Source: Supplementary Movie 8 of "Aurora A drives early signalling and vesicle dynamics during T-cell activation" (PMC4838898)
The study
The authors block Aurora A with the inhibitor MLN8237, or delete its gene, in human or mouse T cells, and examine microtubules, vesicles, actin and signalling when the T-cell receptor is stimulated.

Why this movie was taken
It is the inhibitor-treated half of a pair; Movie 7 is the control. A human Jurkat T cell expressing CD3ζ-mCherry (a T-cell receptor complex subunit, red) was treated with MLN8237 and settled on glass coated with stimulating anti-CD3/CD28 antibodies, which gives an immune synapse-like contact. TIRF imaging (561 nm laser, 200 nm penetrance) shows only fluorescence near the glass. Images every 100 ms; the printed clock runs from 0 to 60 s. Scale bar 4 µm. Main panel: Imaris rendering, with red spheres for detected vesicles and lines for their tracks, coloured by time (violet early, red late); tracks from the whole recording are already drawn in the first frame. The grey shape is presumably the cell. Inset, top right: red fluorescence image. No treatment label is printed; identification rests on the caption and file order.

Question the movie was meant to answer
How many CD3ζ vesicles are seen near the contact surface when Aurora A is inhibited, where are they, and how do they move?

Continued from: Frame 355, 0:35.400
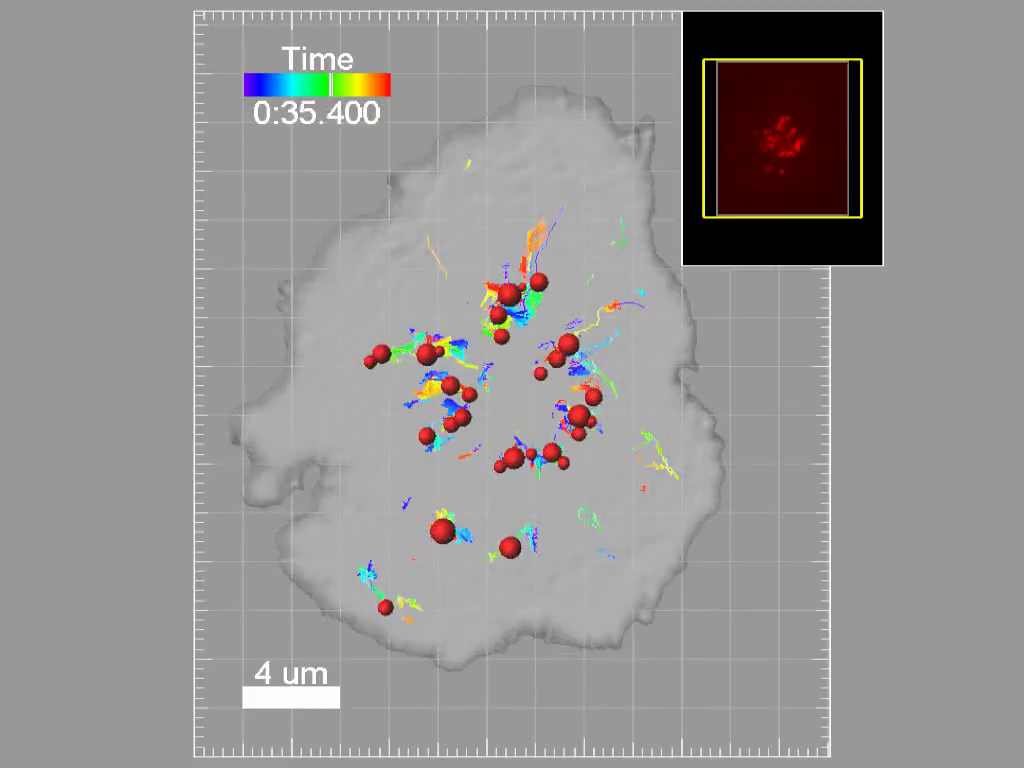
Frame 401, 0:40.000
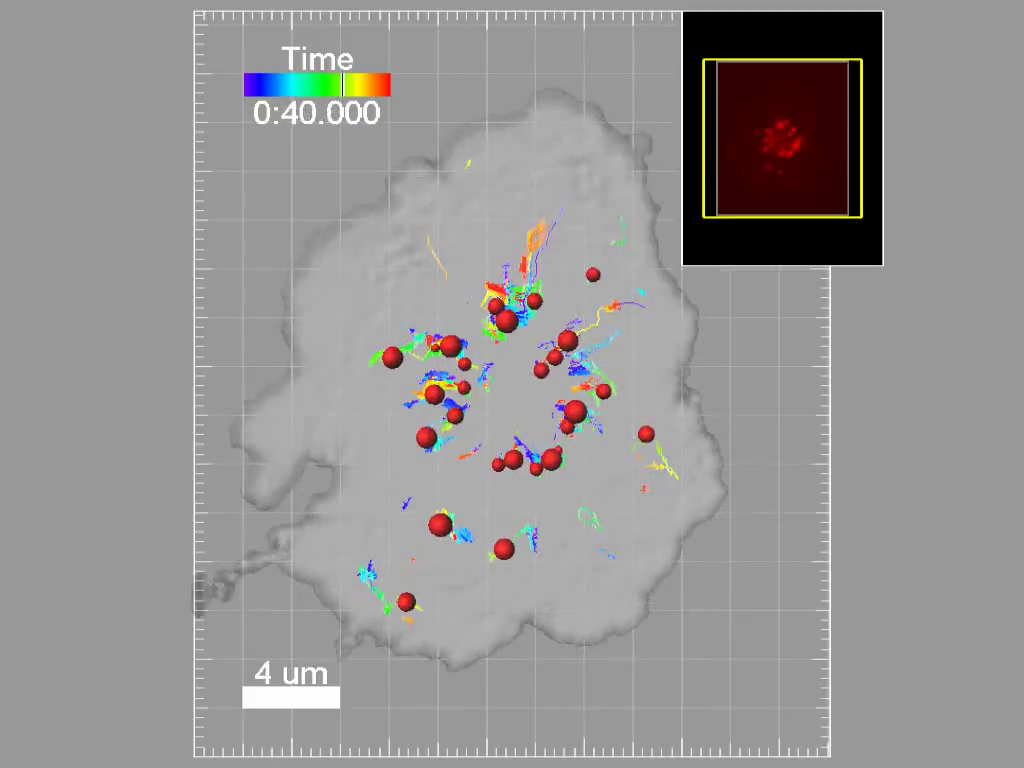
CD3ζ vesicles again enter TIRF range in the periphery rather than being seen to travel there from the ring. A small one is detected at 38.4 s between the ring and the cell margin, with no connecting path. It moves about 0.9 µm outward within 0.4 s, roughly 2 µm/s, while its spot grows, then nearly stops. Descent toward the glass combined with a short kinesin pull would fit the speed, although nothing here identifies the motor and two vesicles seen in succession could look similar. Another, toward the upper margin, is detected only at 40.0 s.

On the same flank, a vesicle just outside the ring is detected from about 36.4 to 38.6 s and then lost, without resolved fusion. The outermost vesicle disappears and returns twice, ending about 0.8 µm along the margin. This supports a reversible tether, if it is the same vesicle.

The vesicles that had moved out on the opposite flank creep back slightly. The ring and open centre persist with about 27 detected, so there is still no clear net delivery.

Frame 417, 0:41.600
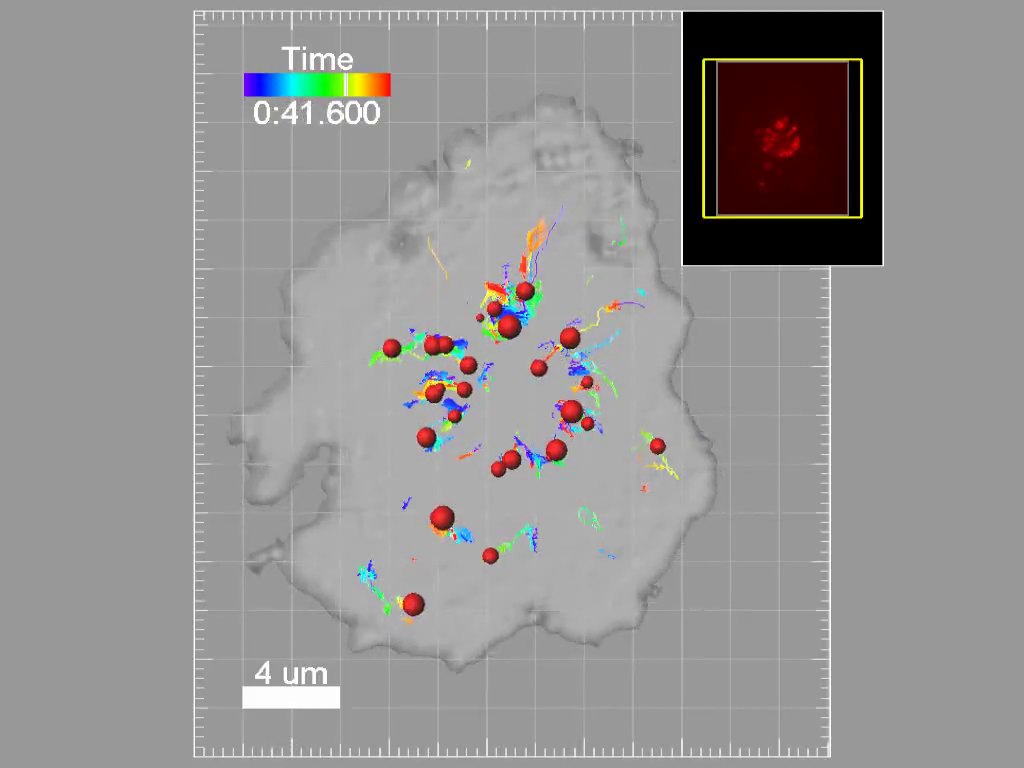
The cell again moves single CD3ζ vesicles in short bursts while the ring holds. Near the margin, a vesicle, probably the one that entered range at 38.4 s, resumes its outward path. It dips slightly inward at 40.4 s, then travels about 0.9 µm toward the edge by 41.6 s. This stop-and-go motion fits intermittent kinesin pulls, although tethered drift could look similar. Below the ring, another vesicle sits still until 40.8 s, then steps about 0.5 µm sideways within 0.4 s and shrinks. A brief motor pull that also lifts it from the glass would explain both changes.

The vesicle near the upper margin is already gone by 40.4 s, so it was a momentary visit or a threshold event. On the ring's inner right flank and lower edge, small vesicles last until 41.2 s and are then undetected, with no resolved fusion. About 25 remain in range, slightly fewer but not a convincing loss; the centre stays open.

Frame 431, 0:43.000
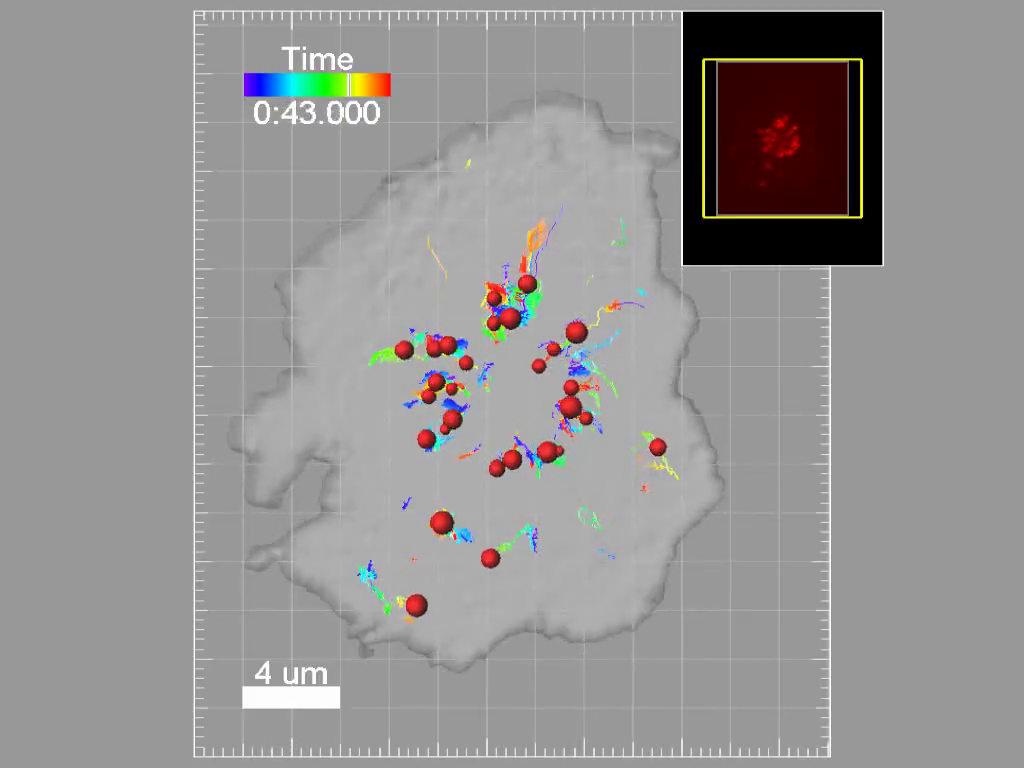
The cell returns to about 28 detected CD3ζ vesicles after the dip to 25, so that dip was not a lasting loss. Small vesicles come into detection on both flanks of the ring, one by 41.8 s and another by 42.4 s. Both persist without a visible path leading to them, so they probably moved into TIRF range or separated from close neighbours.

The three main vesicles of the upper cluster shift outward together by about 0.3–0.4 µm. The rest of the ring does not follow, so a shared local tether or compartment moving is more likely than whole-cell drift. A vesicle on the right flank, missing at 41.8 s, reappears and sits about 0.6 µm farther inward by 42.4 s, then pauses. On the opposite flank, a vesicle that had moved out earlier creeps about 0.5 µm back. Short motor pulls or shifting tethers could explain either.

The margin vesicle's outward run has stopped, again stop-and-go, and no long run occurs.

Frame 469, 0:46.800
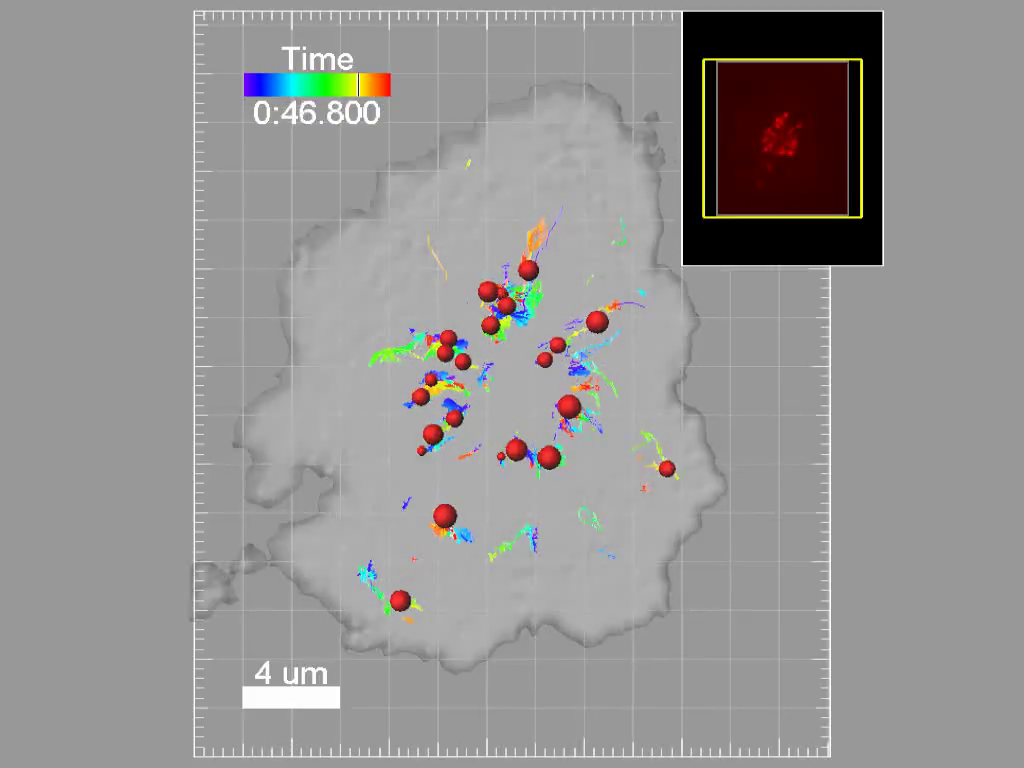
The cell moves several CD3ζ vesicles in opposite directions while the ring's framework holds. Near the margin, the vesicle whose outward run had stalled resumes, covering about 1.5 µm obliquely toward the edge by 44.8 s (0.8 µm/s), then backs up 0.6 µm. The outermost member of the upper cluster slips inward about 0.5 µm, then heads out 1.1 µm after 44.8 s. On the upper right flank, another sits still until 45.6 s, then moves outward at about 0.9 µm/s. Pauses and reversals like these suggest alternating kinesin and dynein pulls, though shifting tethers could contribute.

On the opposite flank, a vesicle that had moved out returns about 0.8 µm while shrinking, then is undetected by 45.6 s, either lifted from the glass or merged with neighbours. One below the ring is lost by 43.6 s without resolved fusion.

About 23 vesicles remain in range, the fewest yet; departure from the TIRF layer, overlap or bleaching could each explain it.

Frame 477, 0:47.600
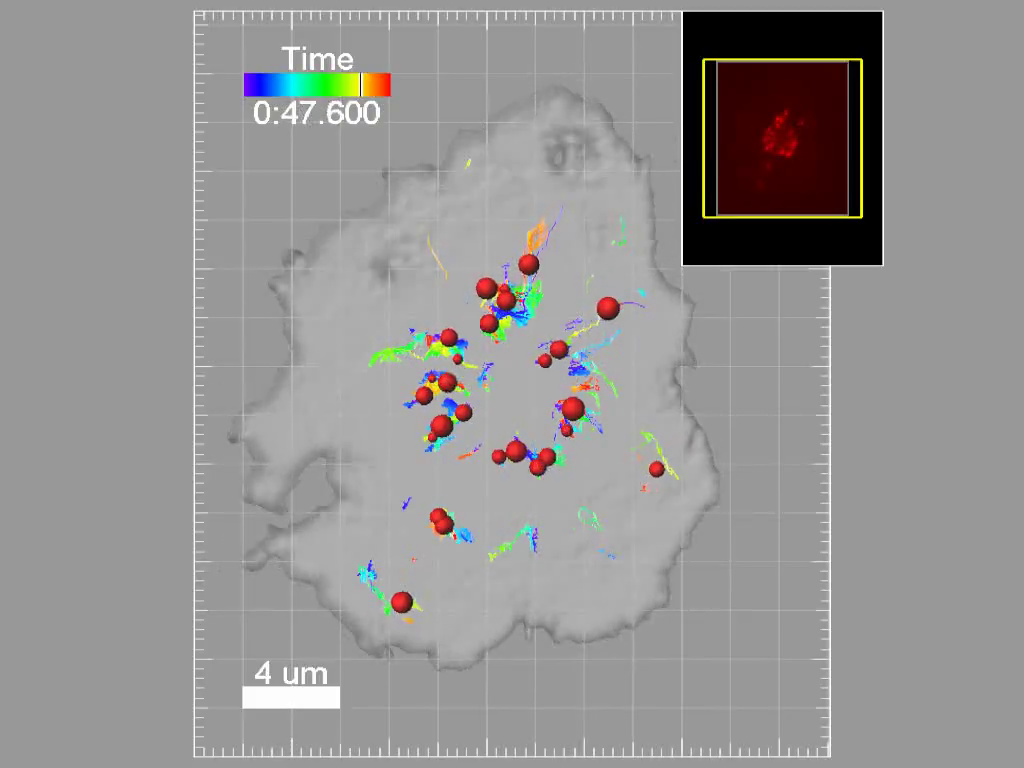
The cell moves CD3ζ vesicles in opposite directions at once. On the upper right flank, the vesicle that had just left the ring continues outward about 0.7 µm, at roughly 0.6 µm/s until 47.2 s and about twice that afterward. This fits kinesin-driven transport better than random wandering, although its motor and microtubules are unlabelled. The vesicle near the margin extends its reversal, moving about 0.4 µm back toward the centre.

On the ring's lower left flank, three neighbouring vesicles shift inward together by about 0.5–0.7 µm. Most other ring vesicles do not follow, so these three probably share a tether, compartment or track.

About 26 vesicles are now detected. A change of two or three is within the usual variation between neighbouring frames, so neither the recent low nor this rebound shows real loss or gain. Much of the rebound comes from single spots, one below the ring and one on its lower edge, becoming close pairs; overlapping vesicles separating explains this more simply than new arrivals, though fission is possible. Bleaching cannot be set aside: CD3ζ fluorescence above background has fallen smoothly by about a third since the start. The centre stays open.

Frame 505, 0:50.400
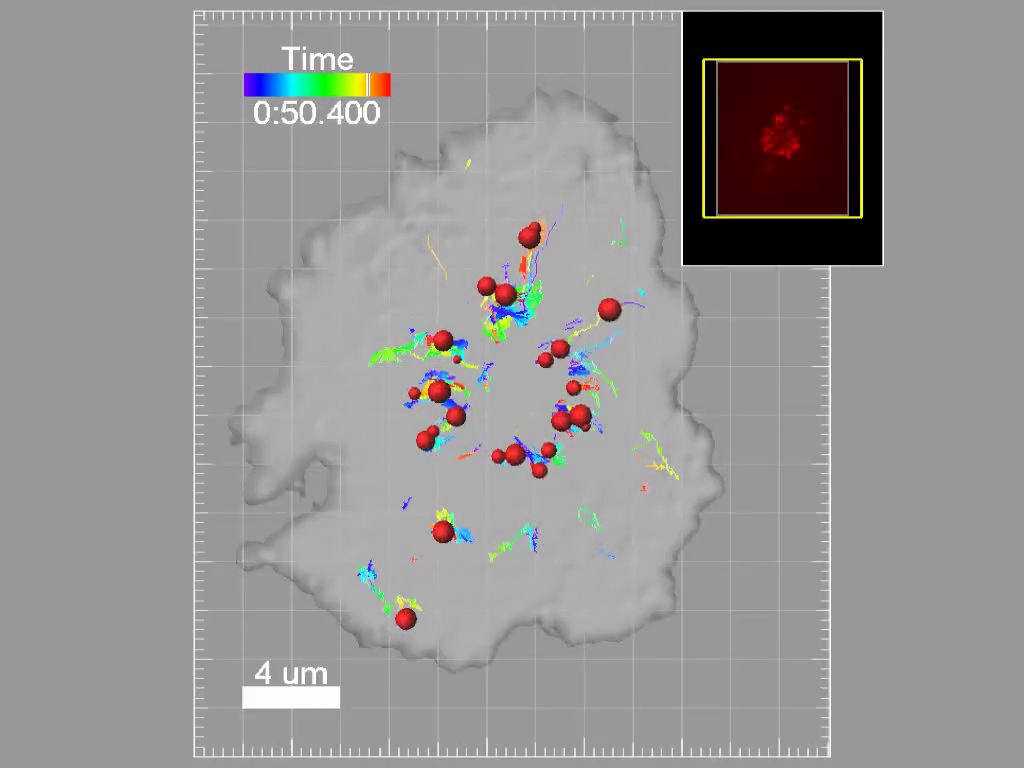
The cell makes another clear fast inward run, on a different radius from the earlier ones. A small CD3ζ vesicle absent at 48.8 s is detected toward the upper left margin at 49.0 s and sits about 1.9 µm closer to the ring by 49.6 s. At roughly 3 µm/s, it is comparable to the early run and fits dynein-driven transport. It is lost by 49.8 s, still short of the ring, so it probably left TIRF range and delivery was not seen.

Meanwhile the outermost upper-cluster vesicle moves outward about 1 µm between 48.0 and 49.0 s, then halts. A short kinesin pull would fit, though a close companion resolved on its leading side at 48.4 s may exaggerate the distance. The vesicle that had left the upper right flank has stopped. The right margin vesicle shrinks, slips slightly inward and is undetected from 48.6 s, suggesting lift from the glass.

The pair below the ring becomes one spot, splits and rejoins, which supports overlapping vesicles over fission. About 24 remain detected around the open centre.

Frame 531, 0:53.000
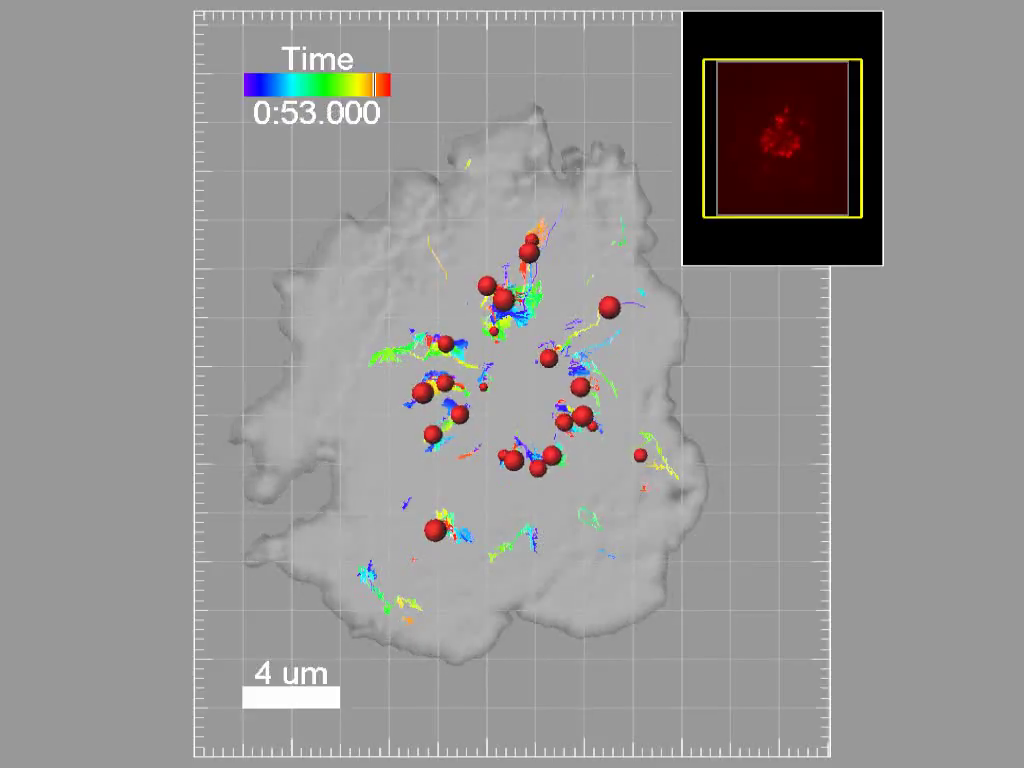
The cell holds most CD3ζ vesicles in place after the second fast run, and the runner does not reappear. The clearest movement is in the outermost upper-cluster vesicle. After a slight outward shift, it moves about 1 µm back toward the centre between 51.2 and 52.6 s, then stops. This fits a switch to a short dynein pull, although its merging and separating with a small companion could exaggerate the distance.

Small vesicles also come into range on the ring's inner side. One below the upper cluster persists from 50.8 s while shrinking; another, at the open centre's left edge, is seen intermittently. Whatever empties the centre therefore does not exclude vesicles strictly.

On the upper right flank, two close vesicles become one spot from 52.0 s. Overlap, loss of one from range or fusion would all fit. The outermost vesicle shrinks and is lost by 53.0 s, when one reappears near the right margin, about where an earlier vesicle vanished. That favours movement in depth over bleaching. About 23 remain, without clear net delivery.

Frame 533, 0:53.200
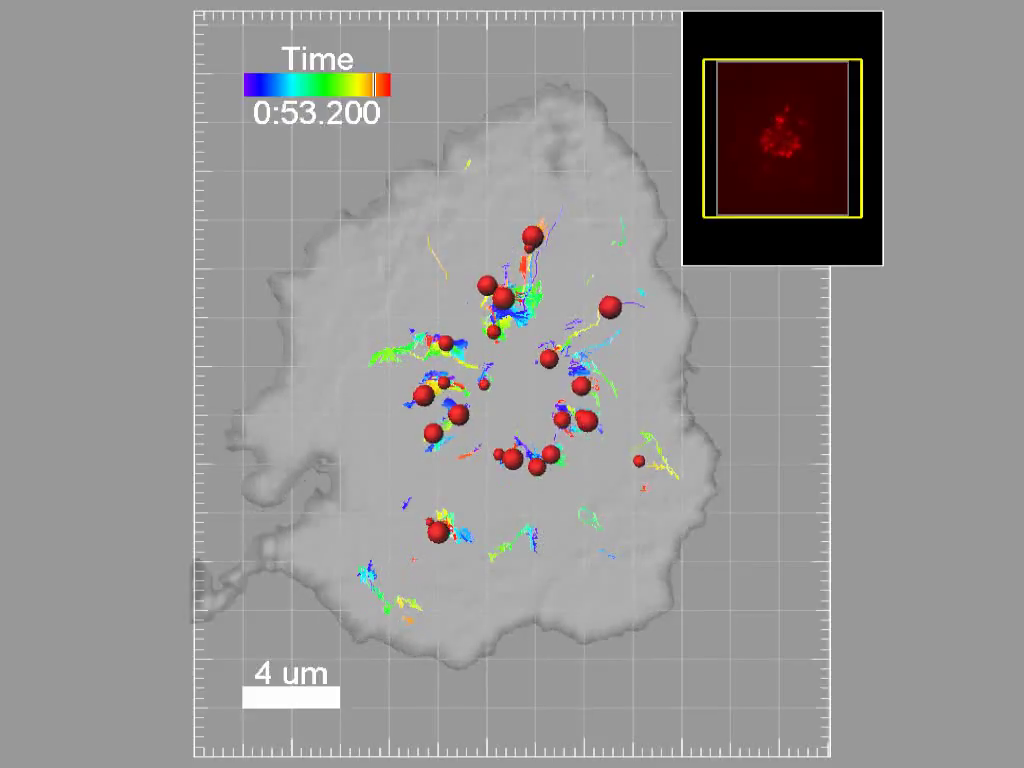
The cell's CD3ζ vesicles essentially stay put over these 0.2 s. The ring and its open centre persist with about 24 vesicles detected, and most members shift by 0.2 µm or less, as expected for tethered or paused cargo.

In the outermost pair of the upper cluster, the larger spot was on the side nearer the centre and is now on the outer side, about 0.7 µm away, with the smaller one inward. Two close vesicles changing in apparent brightness or depth explain this more simply than one leaping past the other. This weakens the earlier reading of a roughly 1 µm dynein pull there, since the same ambiguity could have produced part of that distance.

The two small vesicles on the ring's inner side remain and look larger, consistent with lying closer to the glass, though this is within detection flicker. The outline's sudden change, including a new long side extension, is again too fast for actin-driven protrusion.

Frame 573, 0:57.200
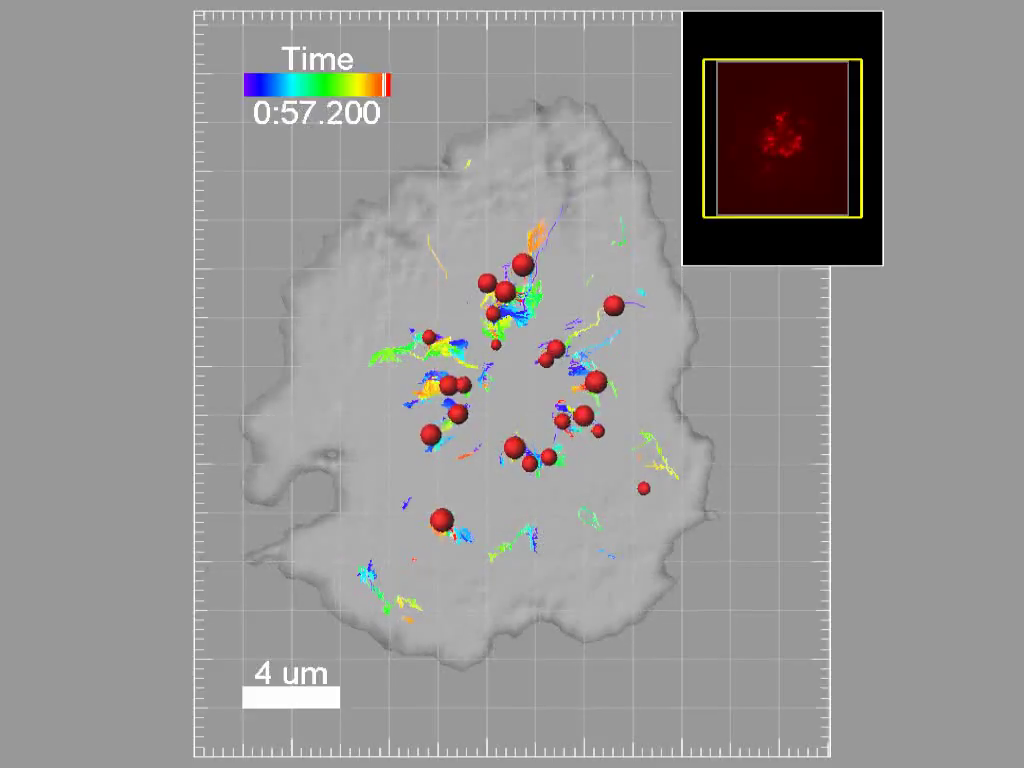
The outermost CD3ζ vesicle of the upper cluster is now drawn back toward the ring. It moves about 1.6 µm inward from 54.4 to 56.4 s, at roughly 0.8 µm/s, then stops beside two nearly stationary neighbours. A brief double spot at 56.0–56.2 s blurs part of the path, but progressive displacement before and after it makes a brightness swap insufficient. Intermittent dynein retrieval fits, so the last note's doubt about a swap should not extend to this move, although a retracting tether remains possible.

On the left flank, two vesicles become one spot by 55.2 s, and a pair is later resolved about 0.9 µm farther inward. They may share a carrier or track, but identities are uncertain through the overlap.

Elsewhere, a vesicle on the lower left, well outside the ring, is detected only from 56.0 to 56.4 s. One near the right margin vanishes, then one appears about 1.1 µm away by 56.8 s. Both suggest exchange with TIRF range. About 22 are detected around the open centre, slightly fewer but not a convincing loss.

